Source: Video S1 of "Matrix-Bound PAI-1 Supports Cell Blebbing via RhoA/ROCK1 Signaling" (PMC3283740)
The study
The authors culture SW620 human colorectal cancer cells without serum on glass coated with a single protein, either PAI-1 (plasminogen activator inhibitor type-1) or collagen, and ask how the coating affects cell shape and behaviour. They sort cells into three shape classes: spindle-shaped, blebbing and round.

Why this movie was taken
It is part of the basic description of live cells of the blebbing class. The cells were seeded on immobilized PAI-1 14-1b, a mutant that stays in its active form for a long time, and were filmed 3 h after seeding. No inhibitor or antibody is mentioned. It is a single grey-scale transmitted-light view (the methods say phase contrast, 40x objective, 37°C; the frames have a shaded-relief look), with no fluorescent marker. Images were taken every 2 min; the file has 101 frames and no printed clock, so the total duration is not stated. Scale bar 10 µm.

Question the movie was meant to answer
What do the cell surface and the cell as a whole do over time on this coating, and on what time scale?

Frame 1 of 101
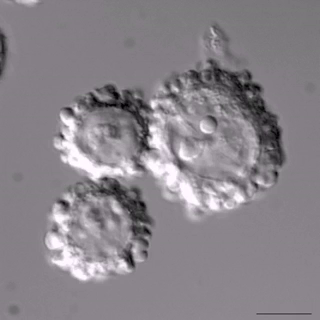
Three SW620 colorectal cancer cells, each rounded and covered in blebs, sit in a touching cluster on immobilized, long-lived active PAI-1. In blebbing cells generally, myosin II tenses the actin cortex beneath the membrane and raises internal pressure. Where membrane separates from cortex, or the cortex ruptures, cytoplasm pushes out a smooth bulge, and a new cortex then assembles under it and pulls it back, usually within a minute or two. PAI-1 inhibits the proteases uPA and tPA and can also bind vitronectin and LRP1, so the coating could act through adhesion or signalling to contractility; this movie cannot separate those routes. It asks whether the blebs turn over, and whether they move or reshape the cell.

About 3 h after seeding, blebs roughly 1–3 µm wide crowd almost the whole margin of all three cells, with no obvious single blebbing pole, which suggests cortical tension is high all round. None has spread into a spindle. The largest cell, about 24 µm across against 17–19 µm for its neighbours, contains two smooth round bodies, probably vacuoles, and a thin tuft of unclear origin lies at its outer edge. Apoptosis can also cause blebbing, but the cell bodies remain unfragmented; a single frame cannot settle it, nor show whether the blebs are cycling.

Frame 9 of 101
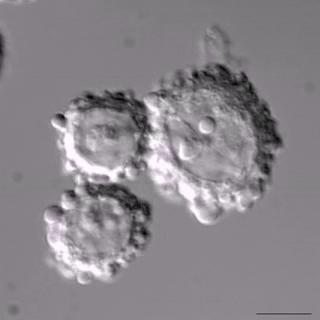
The blebs are turning over while the cells stay put, which fits a living, contractile cortex that repeatedly fails locally and then repairs itself. Over about 14–16 min (the first two images are identical), the lower cell loses the large bleb on its outer flank and, by the last image, has a new one about 3.5 µm wide nearby. The largest cell expands a bulge about 5 µm across on its lower margin, with most of the growth within the final 2 min. Such fast, smooth inflation suggests pressure-driven flow beneath detached membrane rather than slower actin-driven protrusion.

The smaller upper cell first calms to fewer large blebs, then at about 14 min pushes out a new side bleb nearly 3 µm wide within one 2-min step. The largest cell's far margin becomes finely knobbed. Pressure may now be released at fewer weak sites. A bleb stays at the lower cell's base for about 12 min; it keeps its place in every image, so one long-lived bleb is likelier than repeated ones, though 2-min sampling cannot exclude repeats. None of the cells moves away, spreads or fragments, so late apoptotic breakup looks less likely.

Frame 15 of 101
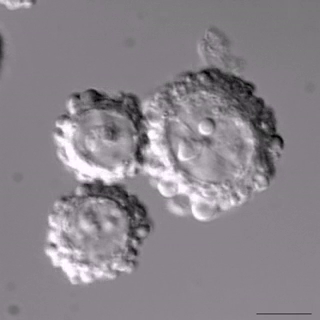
Blebbing carries on all round the cluster, but the blebs have very different lifetimes, so the cortex probably repairs itself at different rates from site to site. The lower cell's new flank bleb shrinks within about 2–4 min, and that flank ends up finely knobbed. On the largest cell, by contrast, the 5 µm bulge is out in every image for 12 min while its tip recedes by a little under 1 µm and its width falls to just over 4 µm. Its smooth, gradual change makes one long-lived bleb likelier than repeated ones; its cortex may have reassembled but be contracting only slowly. Two more bulges join it from about 6 min on and persist, though the fainter one is out of focus and may partly have turned into view.

The smaller upper cell keeps its side bleb for about 6 min, then that bleb shrinks as new ones roughly 3 µm wide swell at its upper shoulder. Its earlier calm was therefore temporary, and the weak sites shift. The cell bodies and the largest cell's probable vacuoles barely change, so this activity produces neither spreading nor net movement.

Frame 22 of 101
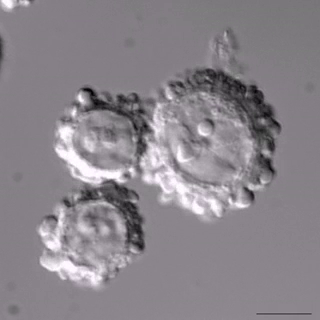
The largest cell finishes pulling in its long-lived bulge, so that bleb was slow to retract, not permanently stalled. The bulge narrows gradually from just over 4 µm to about 3.5 µm over some 12 min, and only in the last 2 min is it replaced by small knobs, giving a lifetime of roughly 24–26 min. Probably its rebuilt cortex drew it in slowly throughout rather than waiting and then contracting at once. The two companion bulges also shrink away, while a new bleb about 4 µm wide swells farther along the same margin within the final 2 min; inflation is thus much faster than retraction.

The lower cell, finely knobbed at first, inflates a bleb about 3.5 µm wide on its outer flank within about 8 min, then a second bulge below it, while its opposite margin draws in slightly. Cytoplasm may be shifting toward a weaker side, but the cell body barely moves. The upper cell's shoulder narrows to one prominent bleb. Weak sites thus keep relocating, without spreading, fragmentation or clear migration.

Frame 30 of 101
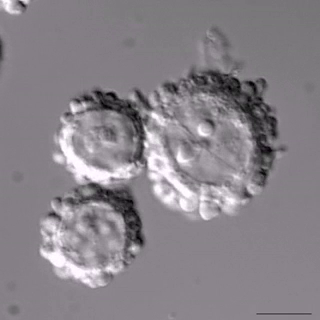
The cells draw in most of their larger blebs and replace many with smaller ones, so cortical repair is catching up at old weak sites while others yield again. The lower cell reduces its flank bleb to knobs within about 6–8 min, but that site re-inflates at about 10 min, so its repair was brief. The bulge below it shrinks from about 4 to 3 µm and is still out at the end, ringed by smaller blebs. The upper cell keeps its 3 µm shoulder bleb for roughly 10 min, then replaces it with a row of smaller blebs. The largest cell's newest bleb lasts about 8 min before shrinking, and by the last few minutes another, about 4 µm wide, has inflated farther round its lower margin. Pressure is probably being released through many sites rather than one fixed pole, which would explain why the cell bodies gain no net movement.

The largest cell also shows a thin spike about 2 µm long on its far side in the final images. It could be a filopodium, a retraction fibre or attached material. Its probable vacuoles persist, and no cell spreads or fragments.

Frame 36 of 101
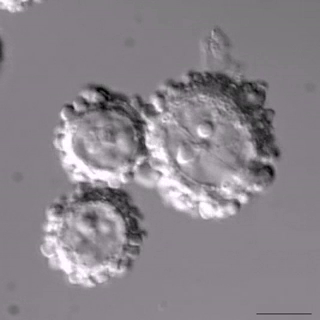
The cells open large blebs again, one of them at a cell–cell junction, so the previous spell of small knobs was not a lasting repair. At the lower edge of the contact between the upper and largest cells, a bulge is barely detectable at about 4 min, roughly 4–5 µm wide by 6 min, and still there at 12 min. Its owner is unclear, but contact with a neighbour evidently does not prevent blebbing there.

The largest cell enlarges a bleb on its outer lower flank to nearly 5 µm over about 10 min, and another swells at its outer upper shoulder in the last few minutes. Such gradual growth may mean the rebuilt cortex keeps yielding under pressure. The upper cell crowns its top with new blebs, while the lower cell stays ringed with small ones.

The largest cell's thin spike persists for about 10 min, then shortens or leaves focus. The cell bodies still neither spread nor move away.

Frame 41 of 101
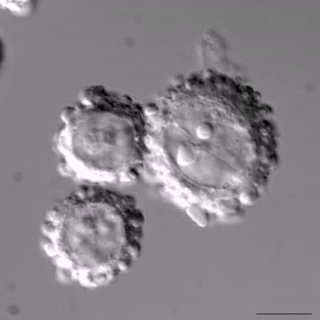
The largest cell pulls in the big blebs it had opened, and fresh ones swell nearby, so the cortex is still repairing old weak sites while new ones give way. Its outer flank bleb keeps its size for about 4 min, then shrinks and is gone by 10 min, a lifetime of roughly 16–20 min; the bleb at its upper shoulder subsides sooner. The bulge at the junction with the upper cell lasts about 12 min in all before shrinking, so contact does not prevent retraction either. These slow cycles probably reflect delayed myosin-driven retraction, though sampling every 2 min favours long-lived blebs and misses fast ones.

Within 2 min the largest cell also pushes out an elongated bulge, about 4 µm long, on its lower margin, and it persists for the rest of the interval. The upper cell enlarges a bleb at its top and its body becomes slightly boxier, perhaps from uneven cortical tension. The lower cell swells modest blebs on both flanks. None of the three spreads, migrates or fragments.

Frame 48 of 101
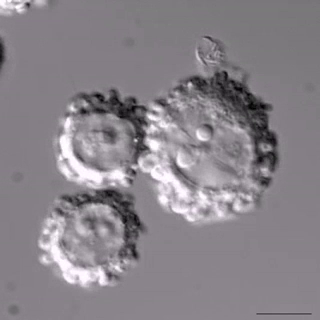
The largest cell withdraws one bulge and reopens its contact region with the upper cell, so the same junction can yield again after repair. Its elongated lower bulge holds for about 2 min, shortens by 4 min and is lost among smaller blebs by about 8 min. Near the upper cell, a bleb about 2.5 µm wide becomes distinct by about 6–8 min; at 12 min a second bleb has swollen beside it within one 2-min step, and by 14 min this one fills the gap, about 3.5 µm wide. Both appear continuous with the largest cell's margin, probably because its cortex gives way there.

The upper cell replaces its large top bleb with a crown of small ones, and the lower cell's inner flank becomes more finely knobbed. Neither cell body moves appreciably.

The faint tuft beside the largest cell turns into a compact, wrinkled body roughly 5 µm wide between about 4 and 8 min and stays so to the end of the interval. It could be membrane recoiling or attached material folding, but a focus change may contribute; the main cell bodies remain intact, so it is not clear evidence of apoptotic breakup.

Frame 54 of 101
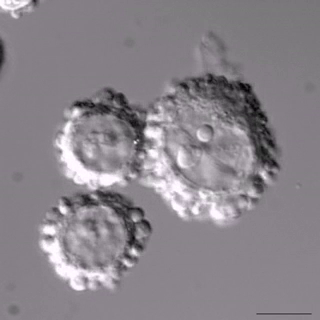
The lower cell renews blebbing on its inner flank, which was finely knobbed, so that spell of small blebs was another pause rather than lasting cortical repair. One bleb is visible there by about 6 min; by 8 min two adjacent blebs, each roughly 3 µm wide, have swollen, and both persist to 12 min. Neighbouring membrane–cortex attachments probably failed almost together. A bleb on its opposite shoulder grows and subsides over the same period, again showing that no single pole dominates.

The largest cell raises the interval's biggest bleb, nearly 5 µm wide, at its base within the first 2 min, and it is still out at 12 min, another fast inflation without prompt retraction. The same cell keeps its junctional bleb for about 10 min, then loses its round outline as a flatter, irregular bulge fills the gap toward the upper cell. The upper cell regroups its small crown into larger blebs and becomes rounder, consistent with its boxy shape reflecting temporary uneven tension.

The wrinkled body beside the largest cell stretches back into a faint tuft by about 6 min. This reversal favours flexible attached material or a focus change over lasting recoil. The cells neither spread nor fragment.

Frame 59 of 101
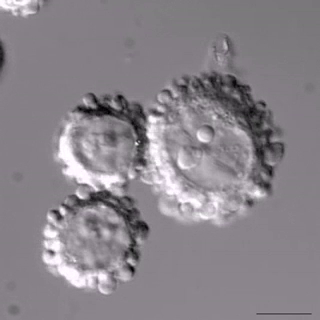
The largest cell shifts its pressure release to new sites, as the cortex keeps failing and repairing locally. On its outer flank a bleb appears at about 6 min, reaches nearly 4 µm by 8 min and is still out at 10 min. A broad, smooth bulge swells from its lower inner margin over the same few minutes. Facing the upper cell, a bleb enlarges early but flattens into the rim by the end, another retraction at this contact.

The lower cell shrinks the upper of its paired blebs by about 6 min while the other lasts longer, so neighbouring patches can fail together yet repair independently. New blebs swell at its base and in the gap below the upper cell. The upper cell flattens along its top again beneath separate blebs, supporting fluctuating cortical tension.

The tuft abruptly becomes compact in the last 2 min, a repeat that suggests reversible folding, though focus may contribute. Cell bodies and the probable vacuoles stay in place.

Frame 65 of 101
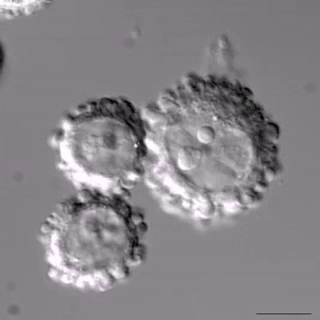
The cells retract several of their larger blebs over about 12 min and open others nearby, so cortical failure and repair still run independently from site to site. The largest cell draws in its outer flank bleb over the first 4–6 min, and its broad lower inner bulge flattens after about 6 min. A fresh bleb roughly 2.5 µm wide then stands out farther up the same flank.

The upper cell lowers its separate top blebs into a compact crown, while a bleb emerges on its outer flank by about 6 min and persists. Another swells toward the gap below it by 10 min.

The lower cell grows a bleb about 3 µm wide on its shoulder between 4 and 8 min, and two smaller ones occupy that site at the end. Its new cortex may have contracted unevenly, or a second bleb may have opened beside the first.

The tuft re-extends within 2 min, further supporting reversible folding or a focus change. The cell bodies and probable vacuoles stay put, so pressure release remains local and produces no net movement.

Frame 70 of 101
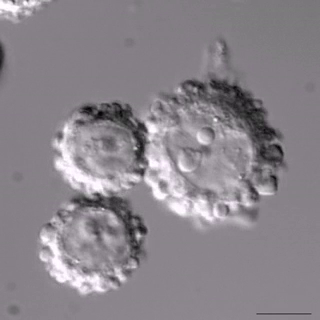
The largest cell now opens blebs one after another along its outer flank, so several neighbouring patches of cortex give way within a few minutes of each other. The bleb already on that flank is joined by a second just below within 2 min and by a third, about 3.5 µm wide, farther down by 6 min. The first has largely subsided by 10 min while the other two remain. In some blebbing cells, a failing patch weakens the membrane–cortex attachments beside it, letting a bleb travel round the margin; that may be happening here, but three blebs could also line up by chance.

By about 8 min a faint, flat-looking flap about 5 µm wide extends from this cell's lower margin. It lacks a bleb's round outline, so it may be a membrane sheet or attached material, or a bleb out of focus.

The upper cell retracts its outer flank bleb by the end and becomes rounder. The lower cell gains a second bleb on its outer flank by 8 min. The cell bodies stay in place.

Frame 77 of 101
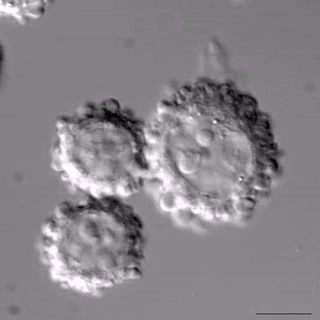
The largest cell shifts its pressure release from the outer flank to its lower margin, as older blebs retract and new patches of cortex yield. Of the two remaining flank blebs, the upper shrinks within about 4–6 min, while the lower lasts some 12 min. The flat flap gives way to rounded bulges within 2 min, so it was more likely a bleb out of focus than a membrane sheet. By about 10 min a distinct bleb, roughly 3 µm wide, stands out on the lower inner margin and persists. Because weak sites open there as well as next to old ones, spread round the margin is not the whole explanation.

The upper cell swells separate blebs along its crown from about 6 min and becomes angular again. Its corner facing the largest cell ends in a narrow bridge, possibly an adhesion under tension or merely overlapping blebs. The lower cell's inner flank becomes finely knobbed, while a small bleb emerges at its base. All three cell bodies stay put.

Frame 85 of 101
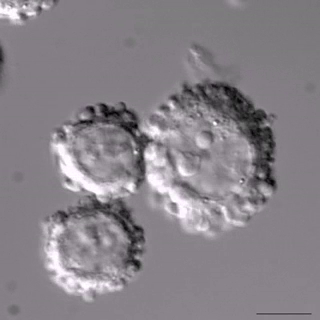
The largest cell reopens its lower outer flank, so a region whose blebs had just been withdrawn gives way again, as expected if its rebuilt cortex is still under tension. A bleb nearly 4 µm wide stands out there by about 6 min and a broader one just below it by 8 min. The first shrinks by about 14 min, while the second is still out, less rounded, at 16 min. Its distinct lower inner bleb subsides by about 6 min as a neighbouring bulge enlarges at the base.

The narrow bridge to the upper cell is gone by 8 min, and the largest cell then raises rounded blebs along that contact. No recoil follows, which favours overlapping blebs over a tensed adhesion.

The upper cell replaces its top bleb with a new crown, while much of its outer lower margin becomes smooth, probably a patch where cortex and membrane are holding together. The tuft leans over, as flexible material would. The cell bodies remain intact and in place.

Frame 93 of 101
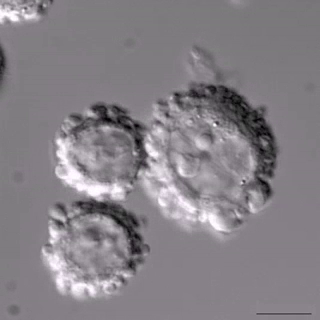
The largest cell concentrates its pressure release in two broad blebs on its lower and outer lower margins, so this repeatedly repaired region remains prone to failure. A smooth bulge roughly 6 µm wide replaces the irregular bulges at its base between 2 and 6 min and is still out at 16 min. On the outer flank, a bleb enlarges more slowly, with most of its growth after 10 min, and reaches about 5 µm. Probably the base yielded quickly as membrane detached, whereas the flank kept giving way under pressure. Along the upper cell's contact, distinct blebs stand out from about 6 to 10 min, then subside into an irregular rim.

The upper cell's smooth outer margin breaks into blebs, one prominent by about 8–10 min, so that stable patch was temporary, and the cell becomes rounder. The lower cell raises a bleb on its outer shoulder by 6 min, later joined by others along that flank. All three cell bodies and the probable vacuoles stay intact and in place.

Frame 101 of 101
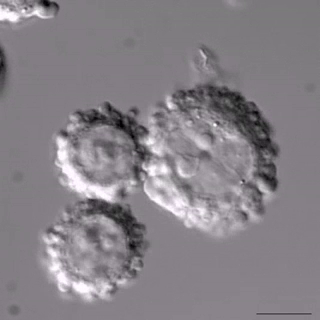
The largest cell shifts its pressure release from its base to the margin near the upper cell, where a much broader stretch of surface gives way. Its basal bulge is withdrawn by about 6 min. At 8 min a rounded bleb stands out below the contact, and by 10 min it is part of a smooth bulge about 10 µm long that is still out at 16 min. Probably detachment spread along the cortex, or adjacent blebs merged. The broad outer-flank bleb breaks into smaller ones as another, 3–4 µm wide, swells farther up.

The upper cell retracts its prominent outer bleb by about 6 min, and the lower cell loses its shoulder blebs by 6–8 min, becoming round and finely knobbed. A fourth cell, mostly out of view, extends a bulbous protrusion by 10 min.

Over roughly 200 min, if every 2-min image was kept, individual blebs come and go within minutes to tens of minutes. The cell bodies neither spread, migrate nor fragment, which favours sustained, non-lethal blebbing, though without a death marker early apoptosis cannot be excluded.

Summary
These SW620 cells behave as contractile bodies whose surfaces repeatedly give way and recover. In blebbing cells generally, myosin II tenses the cortex, pressure inflates membrane where it detaches, and a rebuilt cortex retracts it; none of these molecules is labelled here. About 3 h after seeding, blebs of 1–3 µm already cover all three cells. Larger ones then come and go independently: a 5 µm bulge on the largest cell swells around 16 min, shrinks slowly and is gone by about 42 min. Blebs inflate abruptly, often within one 2-min step, and retract over many minutes. They reopen at repaired sites and at the contact between the upper and largest cells (about 64–76 and again 86–104 min), sometimes side by side along one flank (about 130–138 min). From about 194 min the largest cell raises a smooth bulge about 10 µm long. Times assume 2 min per image; the first two images are identical. No cell becomes a spindle, divides or fragments. The cluster shifts about 3 µm, and a cell at the field edge shifts by the same amount, so stage drift is likelier than migration.

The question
The movie answers largely. On active PAI-1 the surface stays dynamic while the rounded, blebbing state lasts throughout. On the free margins of the two smaller cells, about 60 blebs taller than 0.9 µm could be followed from start to finish: typically about 4 min to peak, then about 14 min to subside, at roughly 0.1 µm/min. Few lasted only one or two images, so brief blebs are a minority at this size, though those shorter than 2 min are undersampled. Frames 9–22 follow one slow bleb; frames 1, 54 and 101 show the same cells intact. The cells shift by under 1 µm relative to one another over about 200 min. In the study's movie at 17 h, a cell on the same coating travels about 25 µm in 160 min, and at 16 h a rounded cell becomes a spindle within about 30 min; neither happens here. With three cells and no collagen or inhibitor comparison, the movie cannot show that PAI-1 causes the blebbing. SW620 cells imaged in another laboratory were also round and strongly blebbing, linked to high ROCK activity, with no PAI-1 treatment described (PMC3492328).

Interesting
First, blebs rise fast and fall slowly: along the smaller cells' free margins, outward jumps of more than 0.8 µm between images outnumber inward ones about three to one. Blebs are usually described as expanding for 10–30 s and retracting in 1–2 min (PMC4632591), so retraction here looks several times slower. A slowly contracting new cortex or slow membrane removal could explain it. I am confident of the asymmetry, but the slowness depends on the stated 2-min interval. Imaging labelled actin, myosin and membrane every few seconds would test this.

Second, the largest cell puts many of its big blebs on its lower and outer lower margins, while its far margin is mostly finely knobbed (frames 30, 54, 101). This could mean uneven membrane–cortex attachment. Confidence is low to moderate, because shading and focus affect visibility. Three-dimensional imaging with labelled ezrin would test it, across many cells.

Third, the largest cell contains persistent round bodies and curved internal boundaries (frames 1–101). These could be vacuoles, several nuclei or, much less certainly, an engulfed cell. The structures are clear; their identity is not. DNA, membrane and lysosome dyes would distinguish them.

